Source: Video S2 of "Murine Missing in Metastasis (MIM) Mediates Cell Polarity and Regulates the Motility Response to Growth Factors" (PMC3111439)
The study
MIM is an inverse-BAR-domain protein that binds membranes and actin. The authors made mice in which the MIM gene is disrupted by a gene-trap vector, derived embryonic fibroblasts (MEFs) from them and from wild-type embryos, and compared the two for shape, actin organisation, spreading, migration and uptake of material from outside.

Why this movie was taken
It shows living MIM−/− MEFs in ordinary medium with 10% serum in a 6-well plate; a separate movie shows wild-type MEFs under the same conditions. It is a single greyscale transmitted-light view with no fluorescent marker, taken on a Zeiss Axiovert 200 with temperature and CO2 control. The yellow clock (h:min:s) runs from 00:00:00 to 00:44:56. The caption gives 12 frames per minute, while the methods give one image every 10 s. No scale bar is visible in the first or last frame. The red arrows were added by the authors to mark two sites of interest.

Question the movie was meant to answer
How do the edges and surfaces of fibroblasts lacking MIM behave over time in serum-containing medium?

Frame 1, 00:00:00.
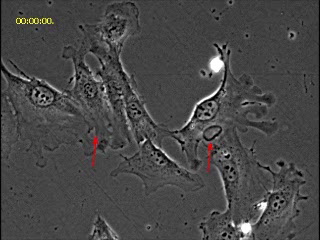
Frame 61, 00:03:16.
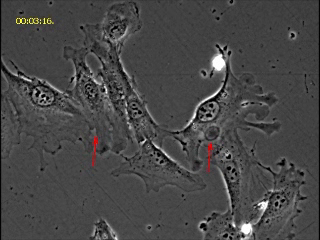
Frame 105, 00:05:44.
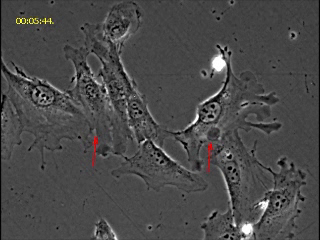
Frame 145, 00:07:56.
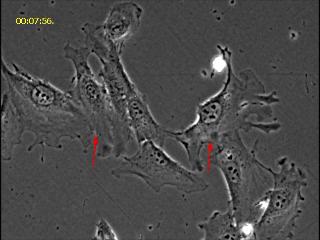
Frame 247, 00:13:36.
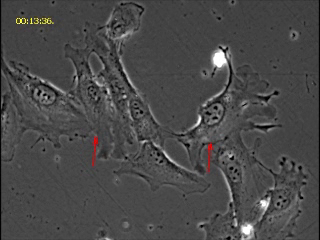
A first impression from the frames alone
The first ring may be a hole through the cell resealing without MIM, not a dorsal ruffle. Seen: at the first frame the ring is a sharp dark outline around a smooth, medium-like grey centre. The inside then fills with a darker layer while the outline softens (by frame 47), and the resulting disc shrinks to nothing by about nine minutes. Established: in endothelial cells MIM has been reported to sense the curved rim of transcellular tunnels and promote Arp2/3-driven resealing. Inference: a thin membrane sheet crossing a hole, followed by thickening, would give this sequence as well as a collapsing actin wall would. If so, the movie shows a MIM-null cell resealing a hole in minutes by a MIM-independent route. That differs from the notes' preferred reading and bears directly on the protein studied. The opening of this ring was not recorded.

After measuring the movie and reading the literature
Ring is a labelled ruffle, probably not a hole
A dark ring on one mouse fibroblast lacking the protein MIM fills in and vanishes in about eight minutes; it fits the fold of upper cell surface that the authors call it better than a hole through the cell, though this kind of movie cannot strictly exclude a hole.

Nothing in this movie shows whether cell membrane lies beneath the ring: there is no marker, no depth, and the opening was missed. The choice between a hole resealing and a surface fold closing is therefore an inference from one event in one MIM-null cell.

The event is real. A closed dark oval below the nucleus at frame 1 softens, darkens inside, shrinks and is gone by about 8.4 minutes. Focus does not explain it: the nucleus of the same cell keeps its contrast while the ring fades.

One part of the description fails. The centre is not medium-like at the start; it is 30 grey levels brighter, crosses medium near frame 25, falls 17-19 below it and ends 16-20 above. Genuine openings in the wild-type movie read 6-23 above medium at their centres, so brightness by itself does not exclude a hole.

The strongest evidence against resealing is the order. Darkness appears first in the centre, behind a brighter annulus, while the outline keeps its size. Endothelial tunnels are reported to close by extensions from their edges. The rim supports this less firmly. It is bright on both sides in 34 of 36 directions, unlike two of two wild-type openings, whose inner edge is far brighter. But two gaps in the main movie also lack a one-sided halo, so this test does not separate cleanly.

The second arrowed ring helps only partly. It opens from a short dark line and collapses to a dot that lasts to the end, which is ruffle behaviour. Its interior stays mostly bright, however, and never shows the dark centre of the first ring. The first ring leaves no obvious vesicle. These differences count against treating the two as the same process, and the nature of the dark disc is untested.

The source caption calls both arrowed structures dynamic dorsal ruffles; its figures show ruffle rings and more ruffling after PDGF and reduced uptake in MIM-null cells. Other work shows that dark phase rings on fibroblasts mark actin maxima and that such rings collapse without added PDGF.

No similar ring was seen in the one wild-type movie, but it is partly defocused with few cells, so no genotype difference is claimed.

Conclusion: circular dorsal ruffle, about 88%; hole, about 6%. The structure is already named in the source. What remains is the undescribed kinetics of a single ring.

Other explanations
1. Hole through the cell resealing without MIM: about 6%. FOR: smooth oval, closure in minutes; true openings read up to +23 above medium, so the bright centre is allowed; main-movie gaps can lack one-sided halos. AGAINST: centre-first darkening with constant outline, whereas endothelial tunnels close by projections from their edges; undershoot below medium; no opening seen. 
2. Vacuole or macropinosome already closed at frame 1 that empties or flattens: about 5%. FOR: ring is closed from the start and its interior differs from the second ring. AGAINST: a dark disc develops as the rim fades; boundary with a late ruffle is blurred. 
3. Focus drift or display scaling: under 1%; nuclear contrast nearly constant while ring fades. 
4. Passing debris or bubble: under 1%; stays in place and shrinks.

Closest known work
Nearest: PMC3111439 (source; passages and figures opened), which already calls this ring a dorsal ruffle. Left over: only unreported kinetics of one ring (centre-first darkening, gone by about 8.4 min).
PMC4289068 (passages opened): fibroblast circular dorsal ruffles by phase contrast; dark rings coincide with actin maxima; close to points or decay. MIM not tested.
PMC5481797 (passages opened): rings expand, contract and collapse, making macropinosomes, without added PDGF; actin-depleted interiors in fixed cells, which does not directly predict the dark disc.
PMC5490010 (passages opened): endothelial tunnels reseal by lamellipodia-like extension from the edges via MIM and Arp2/3 (citing Maddugoda 2011, original not opened); MIM depletion does not prevent actin recruitment at edges. Different cells, trigger and proven holes.
PMC8185649 (passages opened): WAVE complex at closing transcellular holes, a possible MIM-independent route.
PMC8355319 (abstract only): macropinosomes from ruffles in 3D.

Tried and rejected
Ring detector over both movies: missed ring 1, found ring 2 at frames 445 and 457, picked nuclei; not used to claim absence. Radial contour tracker: good to about frame 90, then stuck at its minimum radius. Ring-2 core by erosion: component too small; replaced by radial profiles. Gap and WT-oval boxes in a check included halo or border (s.d. up to 28); replaced by a check. One-sided halo as a decisive hole test: rejected, because main-movie gaps do not show it; their irregular shape may blunt the ray method. Second ring as a match for ring-1 filling: rejected. Defocus as cause of fading: rejected.

